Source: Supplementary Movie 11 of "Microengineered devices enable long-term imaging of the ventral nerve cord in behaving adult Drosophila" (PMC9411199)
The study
The authors build implants, windows and mounts for two-photon recording of the VNC in behaving flies while leaving the gut in place, so flies can feed during imaging.

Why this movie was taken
It is the low-caffeine case of a feeding test (others: sucrose only, high caffeine). An adult female, starved 21-23 h and tethered over an air-supported ball, is fed 8 mg/ml caffeine, 8 mg/ml sucrose and Amaranth dye from a glass needle; the ball is lowered for feeding. GCaMP6f (calcium) and tdTomato (anatomical marker) are expressed throughout the nervous system. Columns, labelled: before, during, right after and 25 min after feeding. Rows: side-view behaviour; ∆F/F of a coronal section of the thoracic cervical connective (axons between brain and VNC; colour bar in %, blue low, red high); motion-corrected raw two-photon data (probably tdTomato red, GCaMP6f cyan). Imaging was about 16 frames/s; playback speed, clock and scale bar are not given.

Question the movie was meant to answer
What do connective activity and the fly's behaviour look like in each of the four periods, and do they differ?

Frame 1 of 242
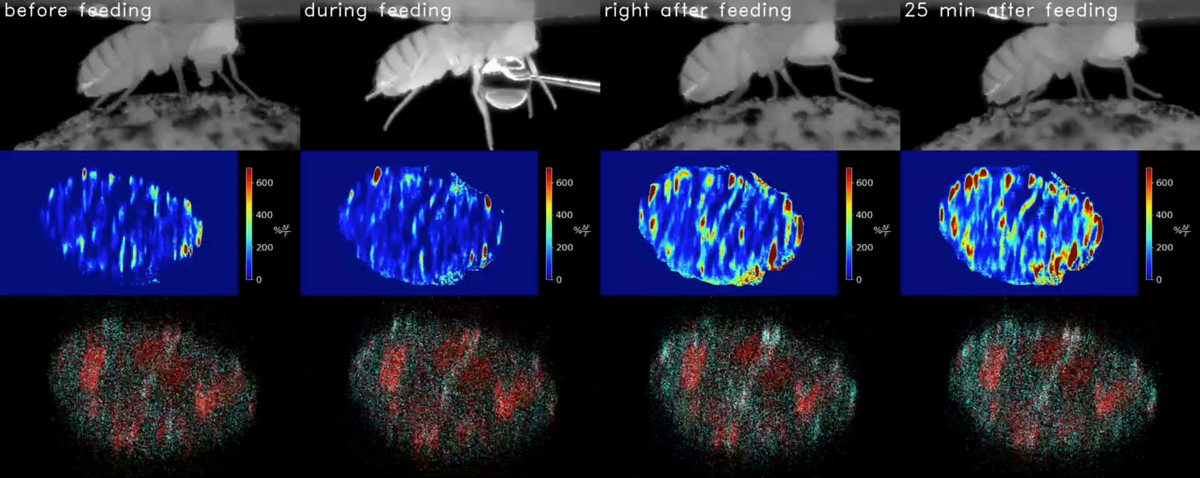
The cervical connective is the cable of axons between brain and ventral nerve cord: descending neurons carry commands for walking, grooming and posture to leg and other motor circuits, while ascending neurons report body movement and state back to the brain. Here it is cut in cross-section, so each hotspot is probably an axon or small bundle, stretched in depth by the optics. GCaMP6f brightens when spiking lets calcium into axons, and tdTomato marks anatomy regardless of activity. The experiment asks how a starved fly's sugar meal with a low caffeine dose changes this traffic; in other work, caffeine keeps flies awake through dopamine signalling, without needing the fly's one known adenosine receptor (PMC4751479).

Before feeding, the fly stands on the ball with its proboscis partly lowered, and only scattered axons, mostly near the connective's margin, are strongly active. During feeding, its legs hang free with the needle at its mouthparts, and the connective is similarly quiet. Right after, and more so at 25 min, many axons exceed 600% ∆F/F, especially peripherally, while the fly stands with a foreleg reaching forward. Ongoing movement could explain this as well as food or caffeine, and one instant per period cannot separate them.

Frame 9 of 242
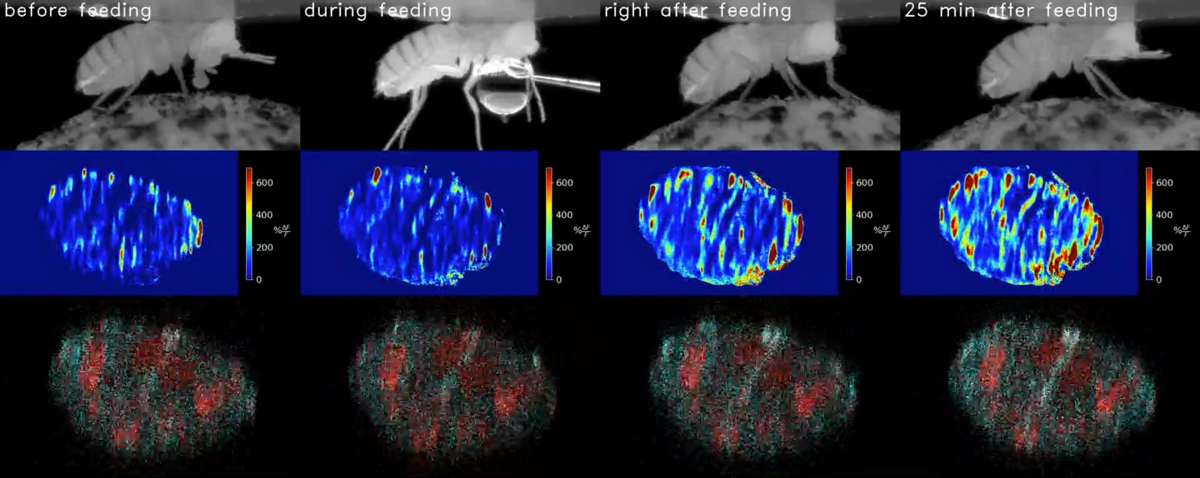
Before feeding, the starved fly extends its proboscis toward the ball while lifting its forelegs off it and holding them out ahead, probably a spontaneous feeding attempt, since no food is in view. Most of its connective stays quiet; only a few marginal axons brighten, one lateral edge by about half. Proboscis motor neurons lie in the brain, so their own drive need not cross this cable.

During feeding, the hind legs swing from a trailing posture to hang together below the body, probably a reflex search for the missing ball, while the same few hotspots persist.

Right after feeding, the fly shifts its legs briefly as the ball moves, then stands with its reaching foreleg settling lower, and many axons remain highly active with only slight dimming. At 25 min, it raises a foreleg as the already elevated marginal axons strengthen a little. This weakens momentary limb movement as the main explanation for the post-feeding rise and favours a more sustained state, though lingering calcium from earlier movement remains possible. Caffeine's contribution cannot be isolated here.

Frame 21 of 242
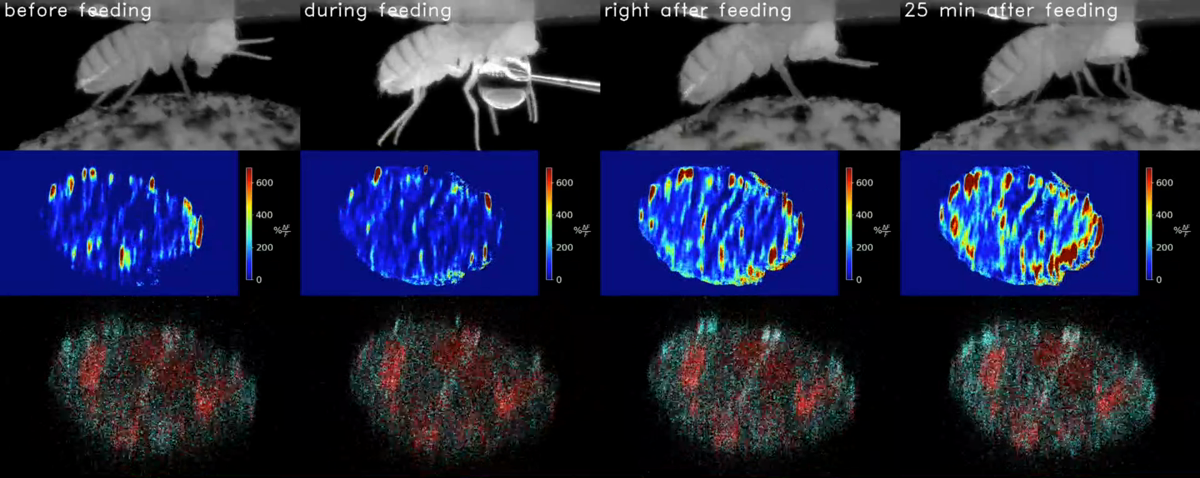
At 25 min, the fly steps repeatedly: its forelegs lift, reach, plant and swing again while the ball's surface pattern shifts beneath it, so this is probably walking. Marginal axons already strongly active rise a little further, the ventral-side cluster most clearly, without pulsing with each step. Many walking-related axons probably carry sustained drive or body-state signals, and GCaMP6f would also blur step-by-step spiking. This corrects the earlier note: ongoing locomotion remains a strong alternative to food or caffeine for the high 25-min activity.

Before feeding, the fly keeps its forelegs raised while several marginal axons brighten against a quiet core, so a small set of axons is recruited rather than the whole cable. Right after feeding, it lifts a foreleg off the ball and stretches it forward; axons at the dorsal edge brighten modestly on an already broad background. During feeding, the legs hang and shift only slightly, with one small marginal spot added, consistent with low demand for locomotor signalling.

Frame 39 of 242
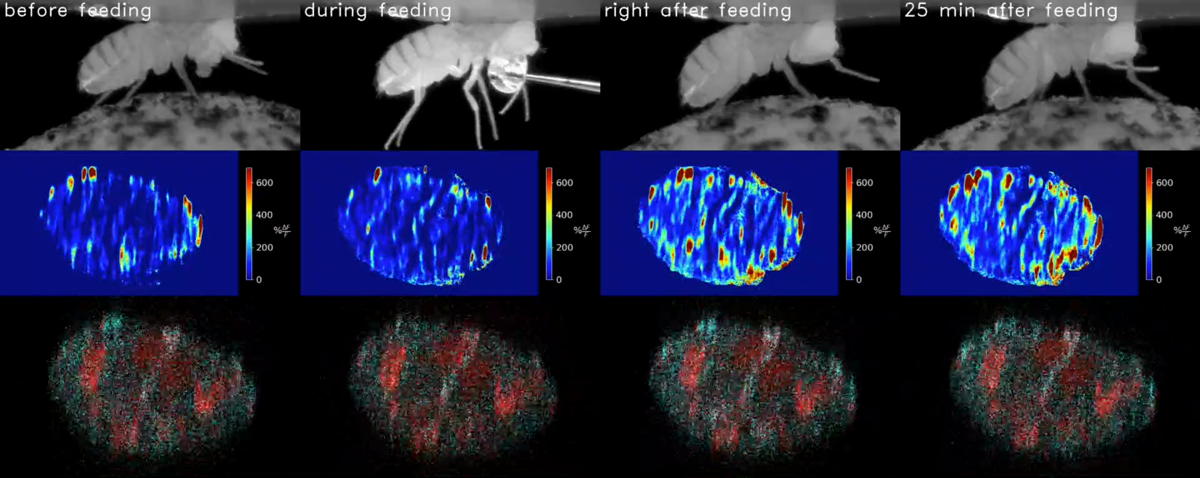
At 25 min, part of the connective's activity falls as walking stops, so that part is probably tied to locomotion. The ball comes to rest while the fly lifts and extends its front legs. The large ventral-side cluster of axons then shrinks gradually rather than switching off, as expected if spiking drops and GCaMP6f calcium drains slowly. Many other marginal axons stay above 600%, so stopping does not return the cable to its pre-feeding state; sustained arousal, the continuing leg movements or residual calcium could hold them up.

Before feeding, the proboscis extends again while the forelegs, still held in the air, dip and lift. Dorsal-edge and upper lateral axons brighten and then begin to ease, while the core dims further, so a few axons join this movement without wider recruitment.

Right after feeding, dorsal-edge axons brighten modestly around the lowering of the outstretched foreleg and stay raised, hinting at a prolonged response.

During feeding, the drop in contact with the mouthparts shrinks to little more than half its height, consistent with ingestion, although swallowing is not visible and fluid could have been drawn back into the needle. The connective remains quiet, so this contact recruits few of its axons.

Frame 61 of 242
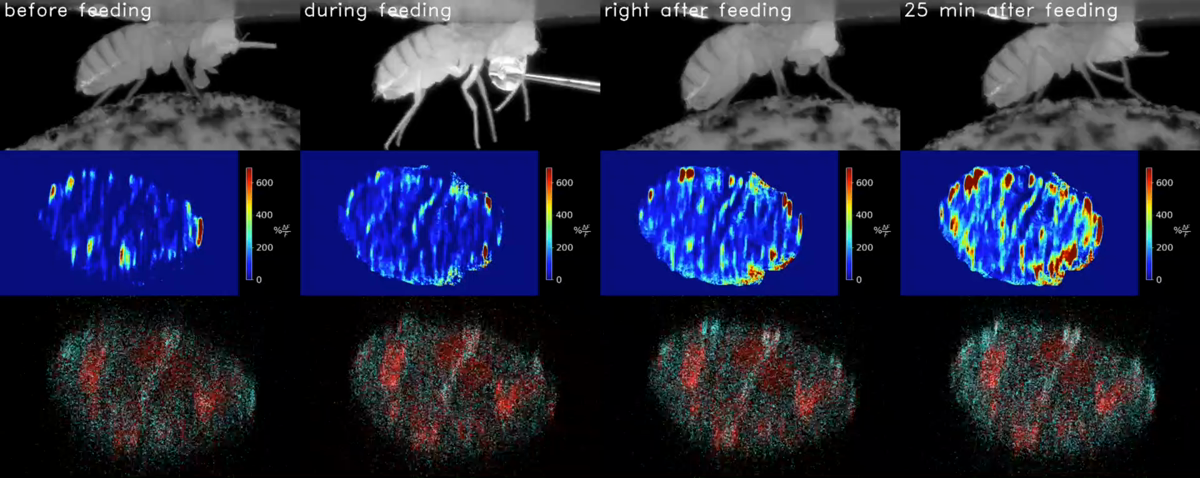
At 25 min, the fly starts walking again and the ventral-side axon cluster re-expands, strengthening the link between these axons and locomotion. After a brief pause, the legs reposition and the forelegs repeatedly reach and plant as the ball turns. The cluster grows over several steps rather than pulsing with each one, suggesting sustained walking drive or body-state feedback smoothed by GCaMP6f; order alone cannot separate descending from ascending axons.

Right after feeding, the outstretched foreleg comes down to the ball while dorsal, lateral and ventral hotspots gradually dim. This corrects the earlier hint of a prolonged response: part of that activity was transient, perhaps tied to the reach, although a broad elevated background remains.

Before feeding, the fly makes its fullest proboscis extension so far, reaching down toward the ball, and raises a foreleg high, yet dorsal and upper lateral axons fade and the connective falls to its lowest level yet. Neither proboscis extension nor foreleg lifting alone therefore reliably engages the bulk of these axons. During feeding, the legs hang nearly still with the drop at the mouthparts, and the connective stays quiet as one dorsal hotspot weakens.

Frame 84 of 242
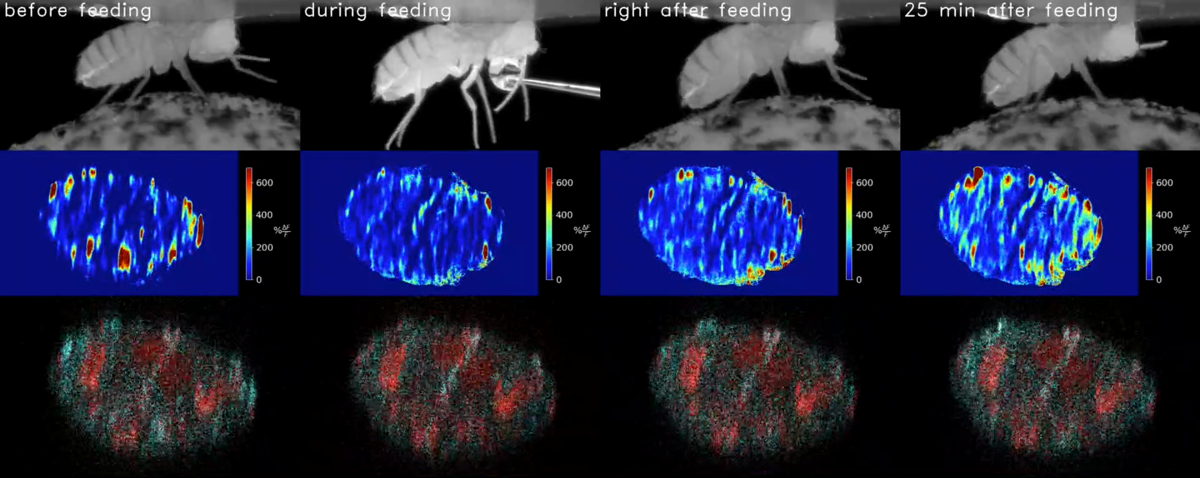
Before feeding, the starved fly recruits a discrete set of axons without walking. Its extended proboscis folds back toward the head while its forelegs stay stretched forward, and ventral, lateral and dorsal-edge axons brighten steadily against a quiet core. Proboscis motor neurons lie in the brain, so these connective axons probably carry foreleg, postural or arousal signals accompanying the movement rather than driving the proboscis itself; in other work, some ascending axons do report proboscis extension to the brain (PMC10076225).

At 25 min, the ventral cluster and much of the core fade gradually as stepping gives way to held-up forelegs, again tying part of this traffic to walking; a dorsal cluster stays above 600%. With forelegs raised in both periods but activity moving in opposite directions, foreleg posture alone cannot set the signal.

Right after feeding, another foreleg reach occurs while the connective keeps dimming, weakening the earlier suggested link to reaching. During feeding, the drop at the mouthparts keeps its size, so any further intake is too small to see here, and the connective stays quiet.

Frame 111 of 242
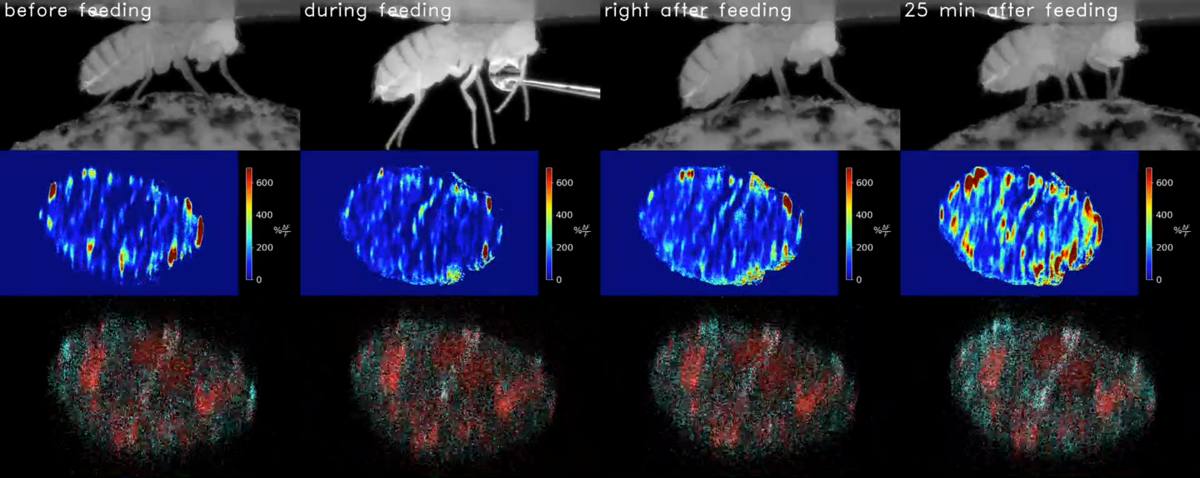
At 25 min, the fly resumes walking and the ventral-side axons and parts of the core are recruited again, the third such rise with stepping. The raised forelegs come down and plant, and activity climbs over successive steps as the ball turns beneath the fly. The rise and the first steps begin within a few frames of each other, too close to tell descending walking drive from ascending body-state feedback through slow, smoothed calcium signals. The abdomen tip also dips briefly to the ball and lifts again. The dorsal cluster stays above 600% through both pause and walking; because the colour scale saturates there, any modulation is hidden.

Before feeding, with the proboscis folded and the forelegs still held out, the recruited axons first brighten a little more, then fade as the forelegs settle onto the ball, so the recruitment was a transient episode probably linked to that posture or to arousal.

Right after feeding, the core and ventral axons keep dimming while the fly barely moves, but dorsal-edge and upper lateral axons brighten, one lateral spot most clearly. Walking therefore cannot explain every axon's activity in this period. During feeding, the legs hang and the connective stays quiet.

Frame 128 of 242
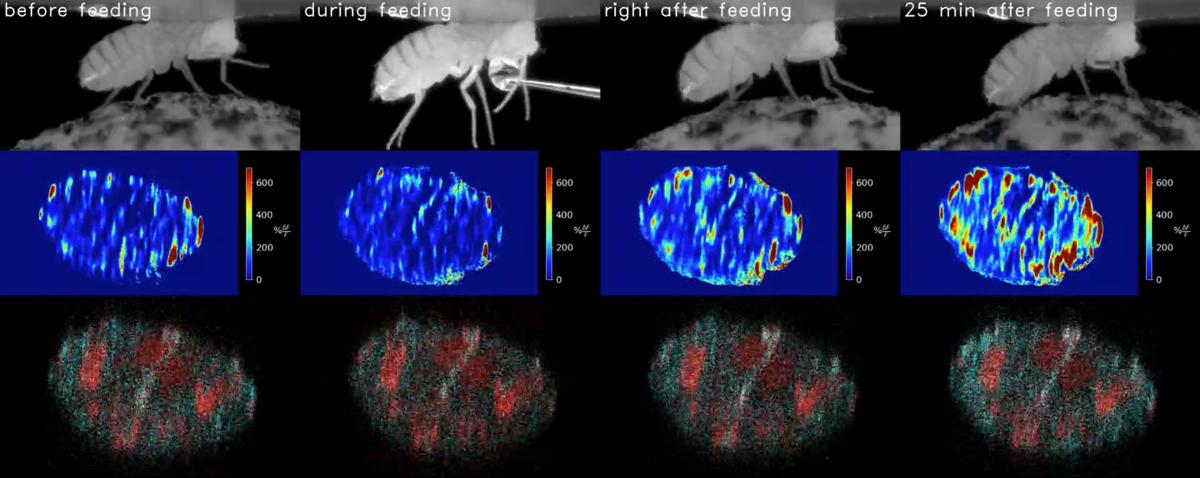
Right after feeding, the fly starts moving with its hind legs, curls its abdomen down toward the ball for a few frames, releases it, and goes on stepping, while a broad set of axons joins in. The ball turns, the legs gather under the body, and a foreleg then reaches far forward. The ventral-side cluster brightens by about half, with dorsal and lateral axons and paired streaks in the core, and the rise continues after the bend ends. Its raw calcium signal climbs as movement starts, so this mixes stepping drive, leg feedback and possibly the abdominal movement. The resemblance to the walking-linked rise at 25 min suggests that both periods draw on overlapping locomotor signals.

At 25 min, the fly keeps walking with repeated foreleg swings, and the ventral and lateral clusters expand further over successive steps, as sustained drive smoothed by GCaMP6f would produce.

Before feeding, the fly stands with its proboscis tip showing and then withdrawn; overall activity changes little, and a late foreleg lift brings no immediate rise. During feeding, the legs hang and the connective remains quiet, with the ventral spots slightly weaker.

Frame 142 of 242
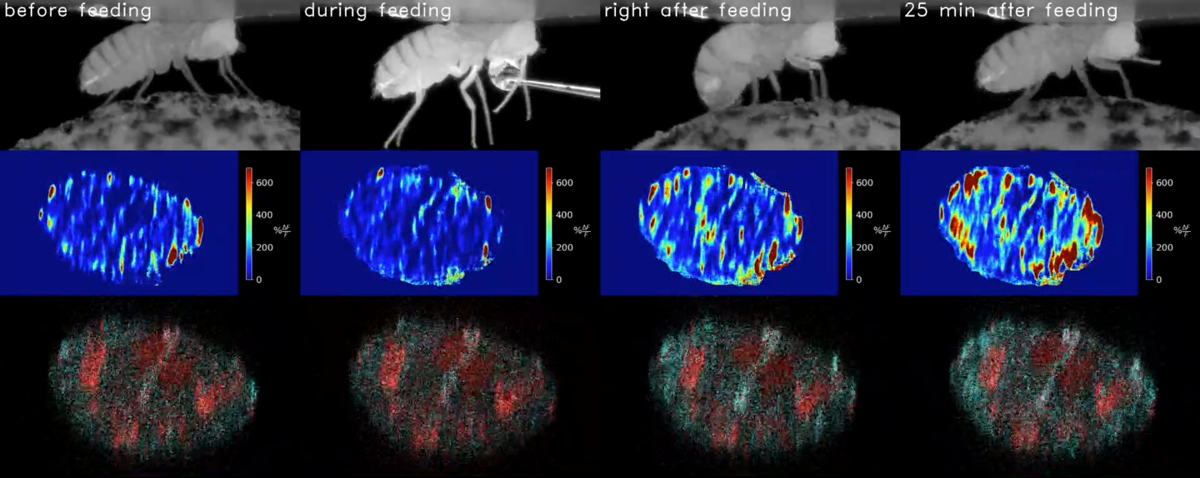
Right after feeding, the fly bends its abdomen down a second time, now more deeply, bringing its tip onto the ball as its legs straighten after a run of stepping and reaching. Core and ventral-side axons brighten while it is still stepping and keep brightening through the bend, whereas some dorsal-edge and lateral hotspots ease. The rise therefore starts before this bend and cannot simply be its consequence; it could mix walking signals, descending preparation for the posture, and feedback from abdomen and legs. In other work, a few descending neurons reach peak calcium just before the egg-laying bend (PMC10356611), too few to stand out here. Probing as in egg-laying, defecation or a postural adjustment could all produce this bend, and no egg or excreta is visible to decide.

At 25 min, the fly takes further steps and then holds a foreleg forward, and the connective gains only slightly, chiefly in lateral axons, so continued stepping adds little more recruitment.

Before feeding, the fly lowers its foreleg and stands, with little change in its axons. During feeding, the legs hang and the connective stays quiet except for a strengthening lateral spot.

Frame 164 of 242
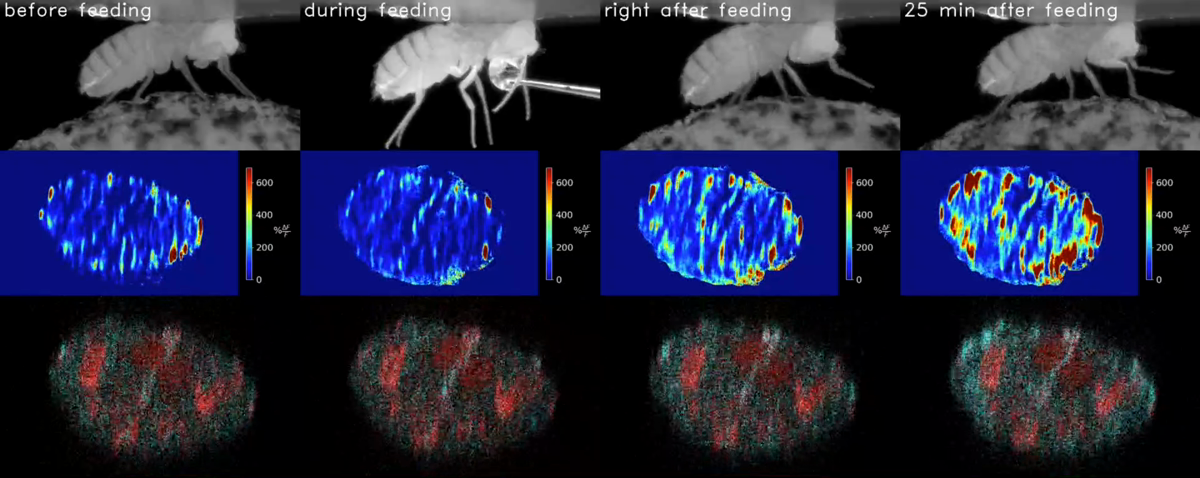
Right after feeding, the fly releases the abdominal bend quickly, yet the connective quiets only gradually. The abdomen swings back up, the legs step and reposition, and the fly then stands with its forelegs stretched forward. Core and ventral-side axons stay bright through the release and stepping, then dim once the stance steadies. Their activity therefore does not follow the bend alone; it fits a longer movement bout whose drive or feedback fades, with GCaMP6f calcium draining slowly afterward. A small dorsal-edge group instead brightens slightly, so the axon groups are not rising and falling as one. No egg or excreta is visible after the bend, leaving its purpose open.

At 25 min, the fly keeps stepping, with brief foreleg holds, and the connective stays level overall; lateral axons on one side ease while those on the other strengthen.

Before feeding, the fly stands almost motionless, and its lateral, ventral and dorsal-edge axons dim, as expected if even this sparse traffic depends partly on movement. During feeding, the legs hang and the connective stays quiet.

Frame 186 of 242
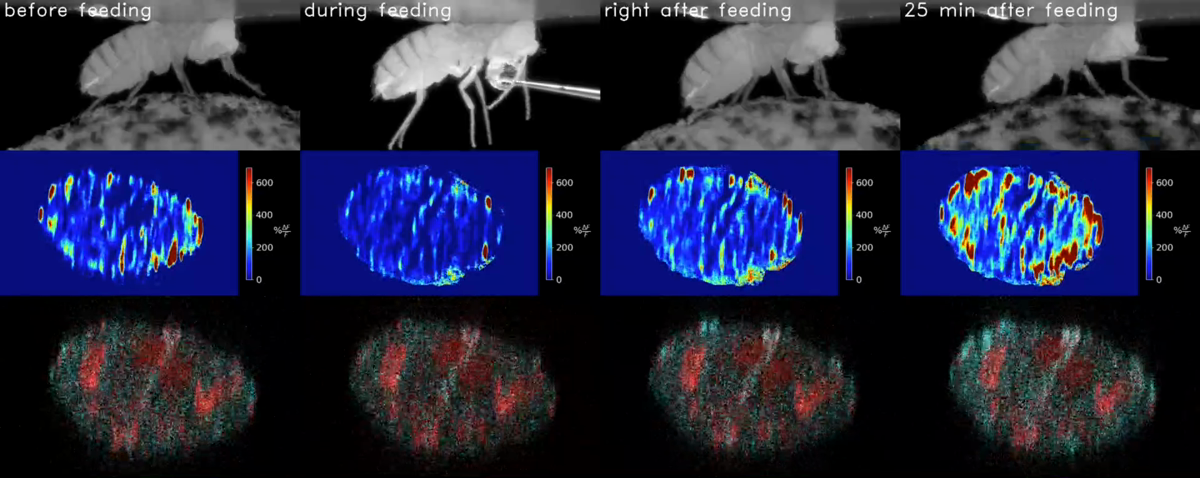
Before feeding, the starved fly repositions its legs and probably takes a few steps, and the ventral-side axons are recruited again. The ball turns and a foreleg reaches down onto it; the ventral cluster and nearby lateral spots then strengthen gradually while the core stays quiet. The ventral response to stepping therefore seems not to require sugar or caffeine. What differs at 25 min is how many axons are active and how strongly, which could reflect longer walking, feeding state or caffeine.

At 25 min, the fly keeps stepping with repeated foreleg swings, yet the connective barely changes, consistent with sustained locomotor drive or feedback, although saturated clusters could hide further modulation.

Right after feeding, the core and several ventral axons keep dimming as the fly holds its foreleg forward and then draws it down. Dorsal-edge axons brighten meanwhile, strengthening the evidence that separate axon groups carry different signals. During feeding, the legs hang and the connective stays quiet, with one lateral spot fading.

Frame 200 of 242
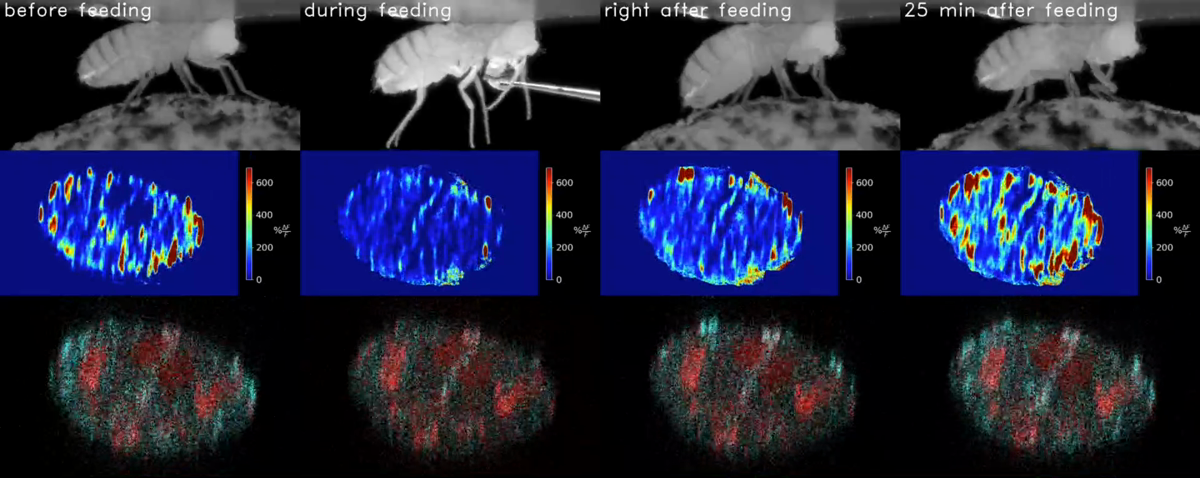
Before feeding, the starved fly recruits more axons as it moves: a foreleg swings straight out ahead and is then planted, while lateral axons on both sides and some core spots brighten gradually and the ventral cluster stays strong. Recruitment outlasts the swing, as expected from sustained drive or body-state feedback smoothed by GCaMP6f. This corrects the previous note's ventral-only picture: a wider set can join before any sugar or caffeine, although 25 min still shows more strongly active axons.

At 25 min, the fly changes from reaching steps to holding its forelegs folded together beneath the head, possibly the start of foreleg rubbing. Dorsal and ventral clusters shrink slightly but most stay saturated, so the change in leg action has not yet reorganised the traffic.

Right after feeding, one dorsal-edge group strengthens further through a foreleg reach and its lowering, while ventral and core axons ease, again separating these groups. During feeding, the legs hang and the connective remains quiet.

